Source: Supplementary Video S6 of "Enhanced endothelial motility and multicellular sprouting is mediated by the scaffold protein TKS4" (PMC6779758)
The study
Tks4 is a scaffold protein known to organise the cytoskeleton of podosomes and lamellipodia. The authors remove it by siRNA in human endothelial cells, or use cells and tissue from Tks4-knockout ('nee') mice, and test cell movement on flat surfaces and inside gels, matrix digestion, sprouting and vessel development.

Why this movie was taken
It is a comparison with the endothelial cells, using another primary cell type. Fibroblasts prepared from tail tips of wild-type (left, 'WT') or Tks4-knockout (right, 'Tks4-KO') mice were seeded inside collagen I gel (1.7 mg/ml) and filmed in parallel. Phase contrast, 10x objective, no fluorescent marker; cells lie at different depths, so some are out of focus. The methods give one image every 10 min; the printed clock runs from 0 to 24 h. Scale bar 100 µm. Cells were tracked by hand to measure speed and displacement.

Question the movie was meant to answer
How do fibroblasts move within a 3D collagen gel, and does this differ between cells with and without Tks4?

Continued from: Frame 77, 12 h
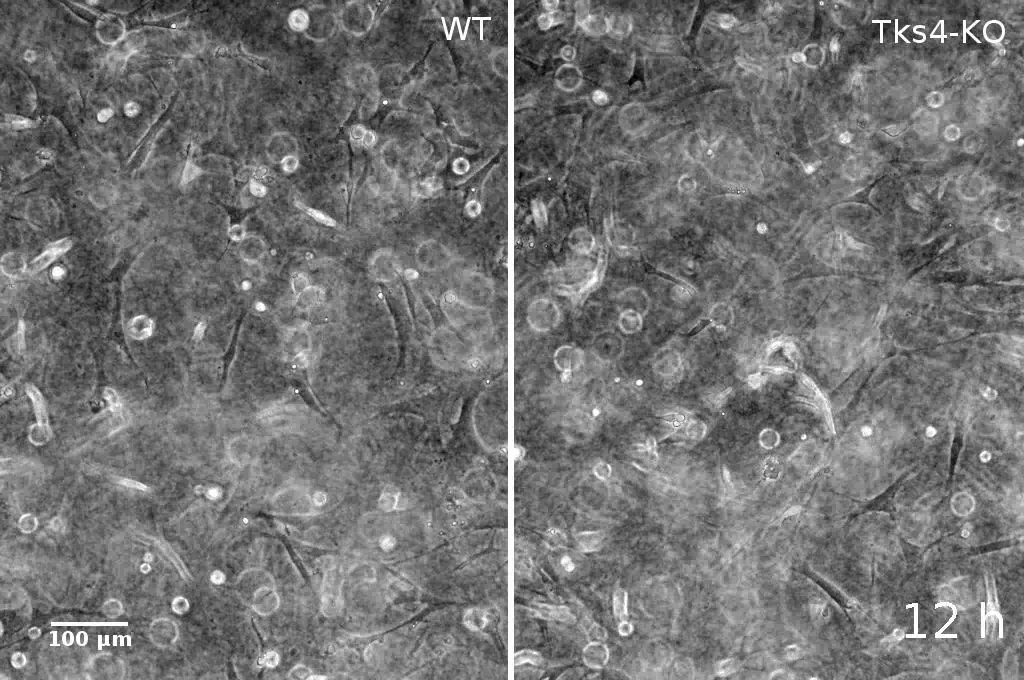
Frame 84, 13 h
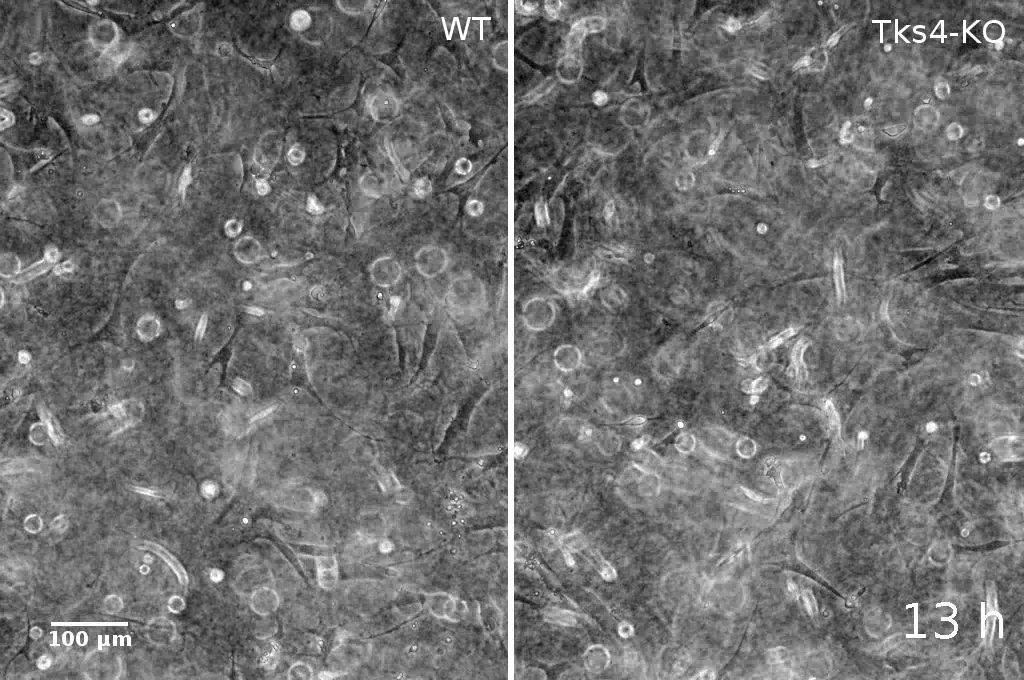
Contacts between knockout fibroblasts are breaking, and the freed cells recoil or regrip elsewhere. The curved cell loses its upper link to the arch and shortens from about 100 to 60 µm towards its lower end, mostly in the first half of the interval. Such quick, one-sided shortening fits adhesion release followed by actomyosin contraction towards the end that still holds. The arch first throws out a beaded process on the far side, withdraws it, and resolves into two bodies, one narrowing into a spindle, so it was probably two overlapping cells. The granular clump nearby stays put, as remains would.

The branched knockout cell lower down first narrows into a slender form; a dark spindle later lies further up beside another, but its identity is uncertain.

A large wild-type cell lengthens into a diagonal spindle, while small particles cluster below it, possibly fragments of a dying cell. Neither genotype has stopped remodelling.

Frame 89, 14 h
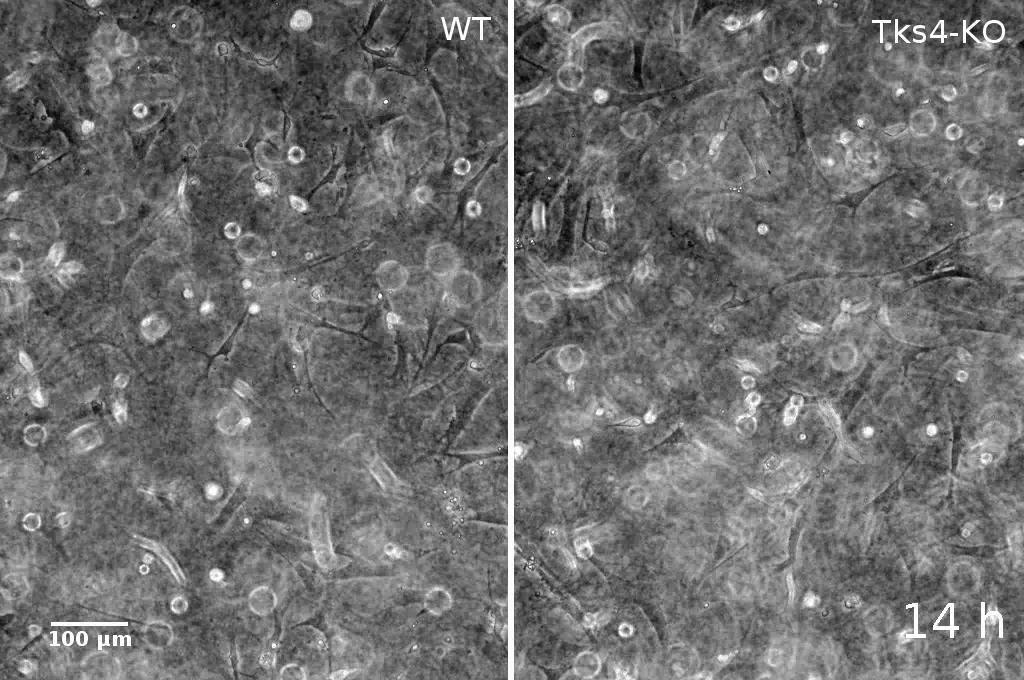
Several knockout fibroblasts now release their ends and contract, then some start again along a new axis. The diagonal dark spindle low in the gel pulls its tip away from a small granular body within about half an hour and gathers into a short, branched cell. A slender upright cell then lies beside it, most likely the same cell regripping other fibrils. The granular body stays put, so the cell released it rather than the gel shifting.

The arch narrows into a compact, two-lobed body, and its sister spindle shortens. Actomyosin contraction after adhesion loss fits, but the lobes could also be a dividing cell or two touching cells. A smooth round cell moves roughly 30 µm towards a nearby round pair while neighbouring remains hardly move; without visible processes, it is probably being pulled.

In the wild-type gel, two parallel spindles give way to branched, arched forms late in the hour, so wild-type cells also reopen side arms. No clear genotype difference emerges.

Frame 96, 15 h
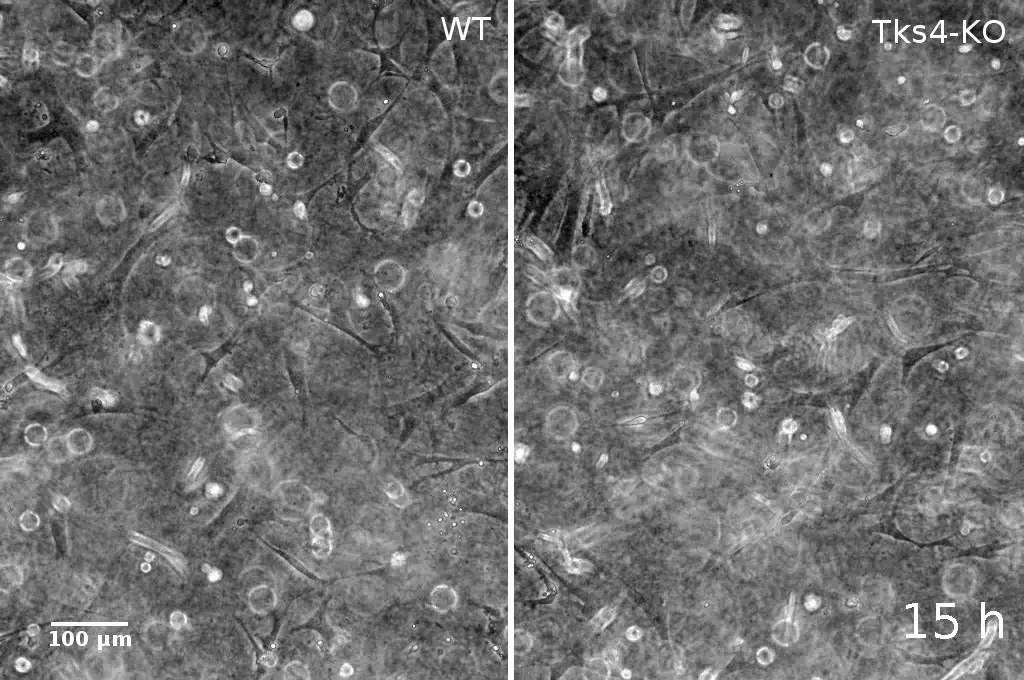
Fibroblasts of both genotypes are switching between contracted and elongated states. In the knockout gel, a small dark branched cell suppresses its side arms and becomes a spindle of roughly 100 µm within about 40 minutes, probably as tension favours its best-anchored ends; its far tip now overlaps a long neighbouring strand, though contact is unproven. Nearby, a bent refractile cell gathers into a short body trailing fine, fan-like streaks, consistent with actomyosin contraction as one end lets go.

The two-lobed knockout body becomes one round body with a short, thin process below it. The division I considered at 14 h is therefore less likely; a single contracting cell, or two cells now overlapping in depth, fits better. The granular remains beside it stay put.

In the wild-type gel, a pale rod of roughly 100 µm becomes lobed but shortens only modestly, to about 80 µm. Two cells lying end to end would explain it as well as one contracting or dividing cell. A wild-type star loses its longest arm but keeps several short ones. These changes show no clear dependence on Tks4.

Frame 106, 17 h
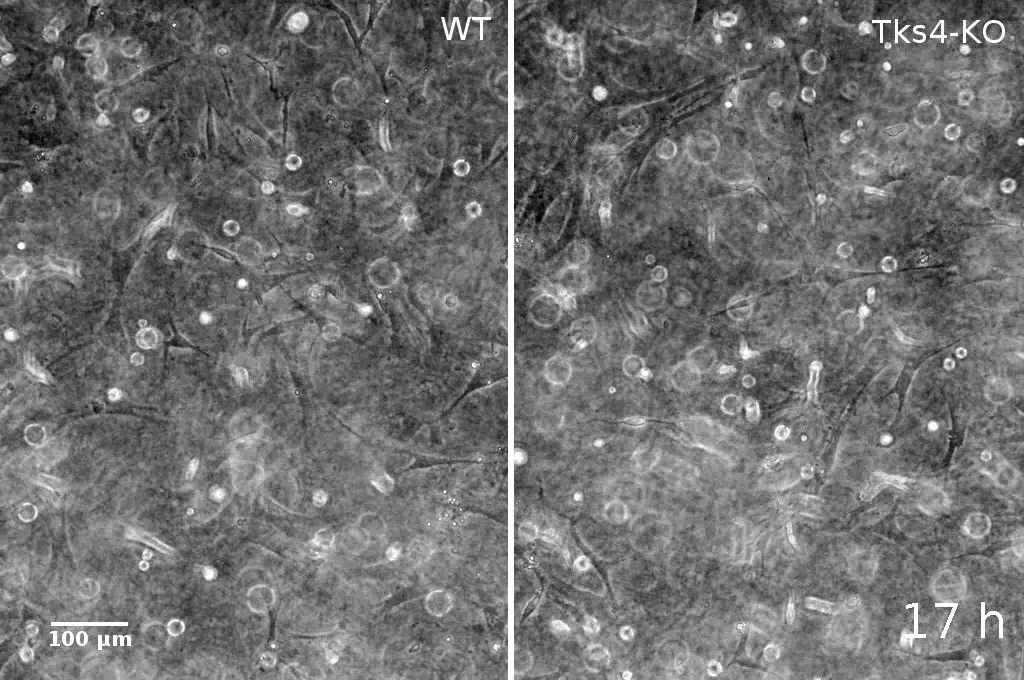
Fibroblasts of both genotypes are now making clear forward steps, the cell body following processes already laid into the collagen. In the knockout gel, a refractile cell with a streaky tail bends and slides along that tail, ending roughly 80 µm away, with its largest step in about 20 minutes. Granular remains nearby hardly move, so this is not gel drift. Such a jump fits rear release and actomyosin contraction towards a firmly held front.

The fan-shaped knockout cell re-forms as a narrow upright rod and advances tens of micrometres. Close by, a broad cell's sideways arm disappears as a diagonal spindle over 150 µm long comes into view, probably by repolarisation, though a second cell entering focus is possible. A thin bipolar knockout cell stays put, and the round cell loses its short process, so that extension failed.

In the wild-type gel, the star-shaped cell shifts about 45 µm towards a nearly stationary round neighbour while lengthening its opposite arm. Tks4 loss clearly permits such steps; their average speed remains unmeasured here.

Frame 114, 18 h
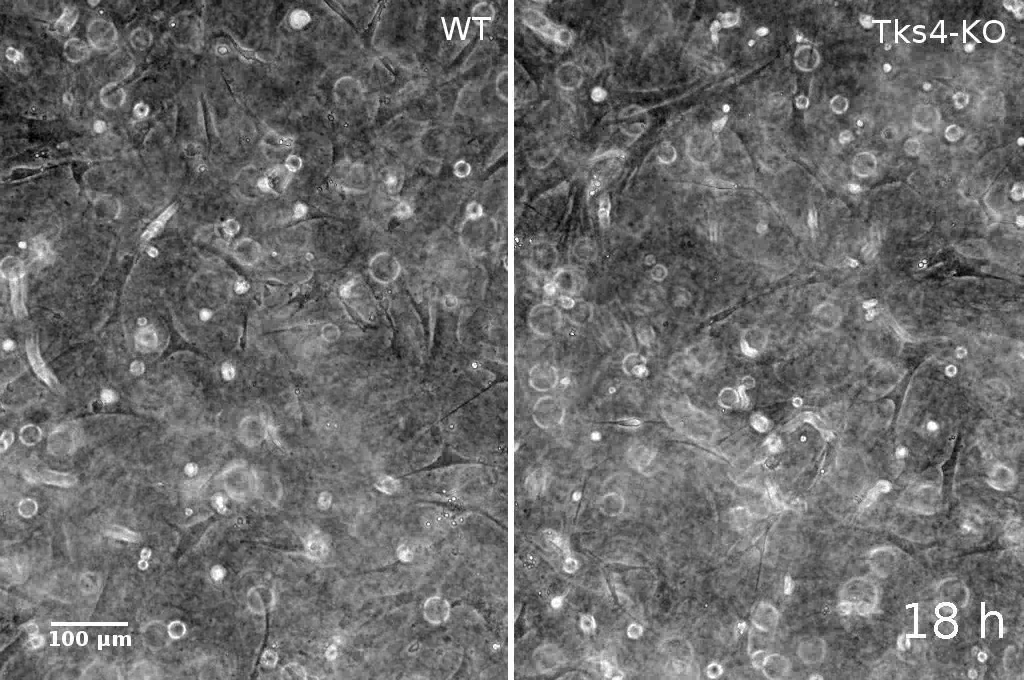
Knockout fibroblasts are losing straight, polarised shapes and reopening several contacts with the collagen. The upright rod shortens into a fan-topped body within about 20 minutes, then becomes an arch with a downward arm about 50 µm from its start. Probably one end lost its grip and actomyosin pulled the body toward the remaining adhesions. The granular remains below hardly move. The diagonal spindle beside it fades from view as the arch forms, by retraction or a depth change.

The long knockout strand above, over 300 µm, resolves into a spindle at one end and a broad, branched cell at the other, so it was probably two overlapping cells. Lower down, a spindle regains side arms. Two stacked round bodies merge into one outline, which fits overlap in depth better than division.

In the wild-type gel, a short, curved refractile cell appears longer late on, while a diagonal neighbour holds its place. Both genotypes still alternate between holding and repositioning.

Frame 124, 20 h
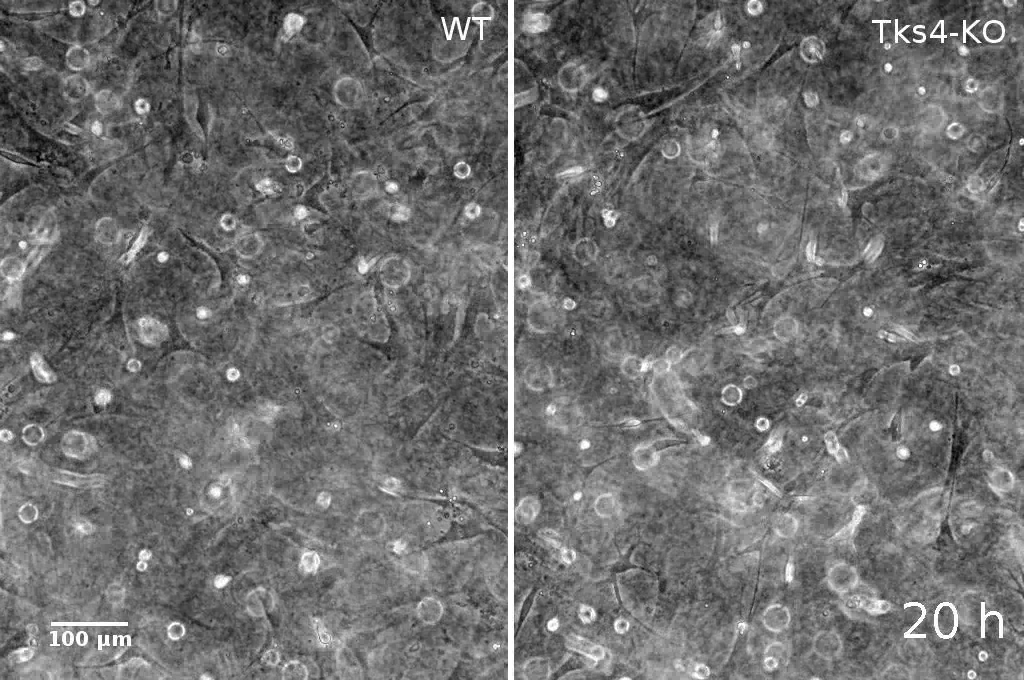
Knockout fibroblasts continue to contract, advance and repolarise independently of their neighbours. A refractile cell leaves the stationary round body it had been touching, and its bright end finishes roughly 75 µm away, at the tip of a pale, curved form that is either its own extended body or a deeper cell. Protrusion along new fibrils and release of the old contact would explain this, and the unmoved granular remains exclude gel drift. The arch quickly straightens into a rod, then shortens into a compact body, probably through actomyosin contraction after side adhesions fail. A dark spindle near the right edge roughly doubles in length, to nearly 200 µm.

Polarity remains reversible: a slender knockout cell lower down reopens into a dark star within the last 40 minutes or so. A curved wild-type refractile cell shortens by about half, mostly in the first half of the interval. Tks4 is evidently unnecessary for these late shape changes or for travel, though equal speed is not established.

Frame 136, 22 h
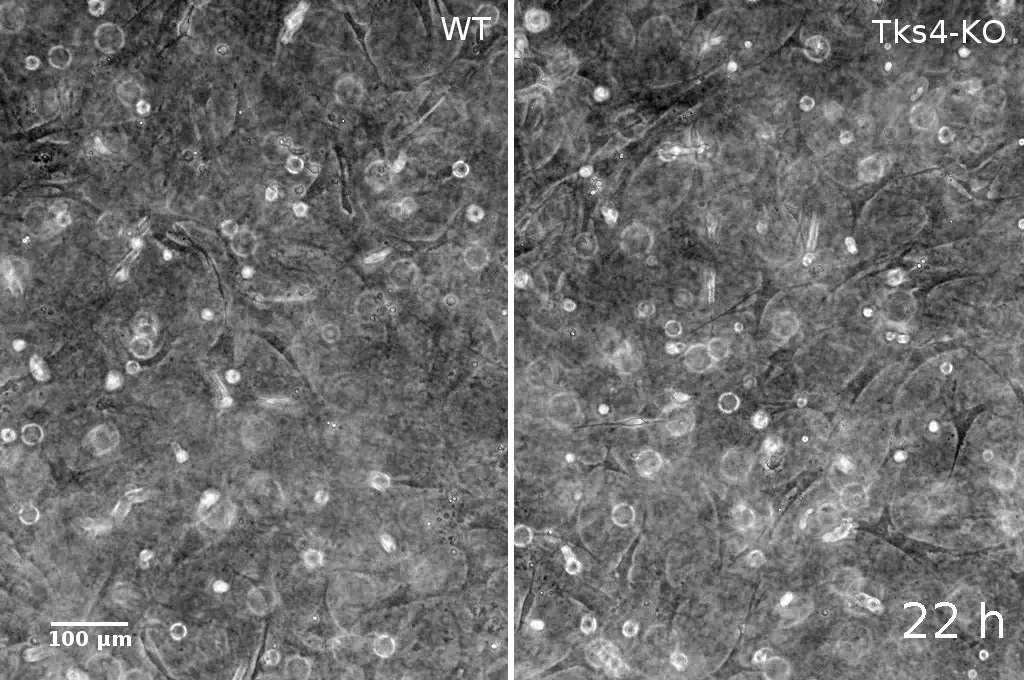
Knockout fibroblasts are changing direction as well as giving up extensions. The refractile cell that left its round neighbour loses its curved, elongated outline within about an hour, yet its bright end does not go back: it turns and travels some 60 µm in a new direction, staying about 75 µm from the round body. The displacement has therefore lasted, and only the long shape was temporary. The nearly 200 µm dark spindle at the right loses its lower part from view early on and ends as a short, three-cornered cell; adhesion release followed by actomyosin contraction would explain it, although the spindle may also have tilted out of focus.

Translocation is clear nearby too: a refractile body leaves the side of a dark, multi-armed cell, becomes an upright rod and moves steadily about 50 µm during the last hour. The granular remains barely shift, so drift is excluded. Low in the knockout gel, a thin strand broadens into a branched cell.

In the wild-type gel, a dark spindle of about 100 µm replaces a shorter branched form, by elongation or entry into focus. Late motility remains evident without Tks4.

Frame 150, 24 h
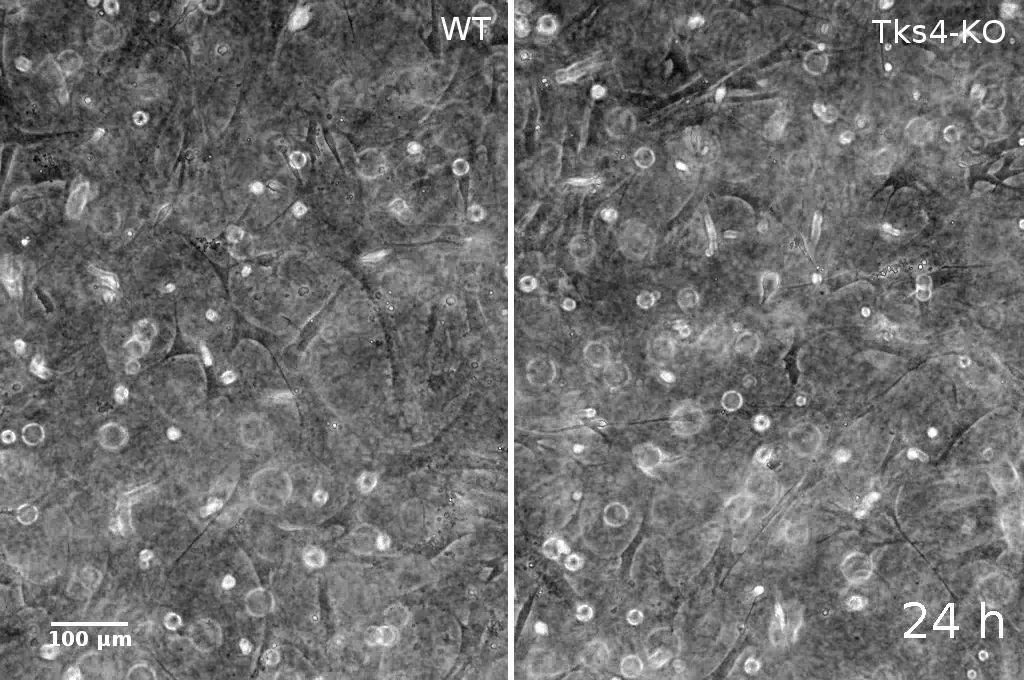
Fibroblasts of both genotypes are still hauling their bodies through collagen as filming ends. The farthest traveller I could follow is a refractile knockout cell, which moves steadily about 110 µm in some two hours while the granular remains hold their place. The thin bipolar knockout cell, stationary at 17 h, now slides its body about 40 µm along its own axis, leaving a long, fine strand behind; adhesions ahead probably hold while actomyosin draws the nucleus forward. The upright knockout rod climbs another 40-45 µm and meets a second rod, so its travel is sustained.

Shape remains reversible. The star-like knockout cell fades within the first hour or so, while a broad, faint cell below it becomes a compact, dark, irregular body; contraction or a focus change would explain either.

In the wild-type gel, a refractile cell moves roughly 45 µm past an unmoving round neighbour, which excludes drift. Many round cells of both genotypes never visibly engage. Tks4 is thus dispensable for 3D translocation here; only wider tracking can show whether average speed differs.

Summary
Fibroblasts move through collagen by extending processes, gripping fibrils and pulling the body after them. Integrin adhesion, actin protrusion and actomyosin traction probably drive this, but none is labelled. At 0 h most cells of both genotypes are round, with a spiky or branched minority. Spreading is fastest between about 1 and 2 h, as many-armed cells narrow into spindles, and it levels off after about 3 h in both gels. Bodies begin to advance around 4-7 h, when elongated cells are common in both gels.

From 8 h to 24 h the cells show no steady march. They extend, hold, let go, contract and choose new axes, with jumps of tens of micrometres between pauses. One wild-type body leaves its partner and moves about 45 µm near 11 h, a knockout cell slides about 80 µm near 17 h, and another knockout cell travels about 110 µm after 22 h. Extensions are often withdrawn, yet some displacements last even when the long shape is lost, as in a knockout cell between 18 and 22 h. Many cells stay round throughout.

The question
The movie answers this partly. It shows clearly how the fibroblasts move: they elongate, then the body follows in intermittent steps, with frequent changes of axis (7, 11 and 17 h frames, and the intervals between them). Cells without Tks4 do all of this, so Tks4 is not essential for spreading or translocation here. The authors' legend describes the wild-type side as more motile. I could not see that in this pair: automatically followed profiles shift about 9-11 µm per hour in both gels, slightly less in wild type. The same simple measure does show the higher motility reported for control endothelial cells and wild-type macrophages in the companion movies. It cannot overrule the authors' manual tracks, because each genotype has one field, profiles leave focus and overlap, and shape change counts as movement. Tracking across replicate gels is needed to settle the size of any difference.

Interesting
First, many cells of both genotypes stay round beside active neighbours. They may be dead, unattached or, occasionally, in mitosis. I am confident that round cells persist, but not why. Viability dye, a nuclear marker and active-integrin staining would separate these states.

Second, a knockout spindle near 8 h rounds up, splits into two touching bodies, and by about 10 h these are two elongated cells end to end on the same axis. Division is near certain. That the daughters reuse the mother's track in the collagen is a guess; labelled histones with reflectance-imaged collagen would test it.

Third, a round knockout cell turns granular near 1.5 h and stays in place as a clump to the end, while living cells press against it, round up, spread again and leave; a wild-type cell also turns granular near 10 h. Fibroblasts can engulf dying cells (PMC5712531), so neighbours might be feeding, merely crawling over, or overlapping in depth. I am fairly confident that these are remains and unsure about contact; confocal stacks with a death marker and mosaic labelling would decide.

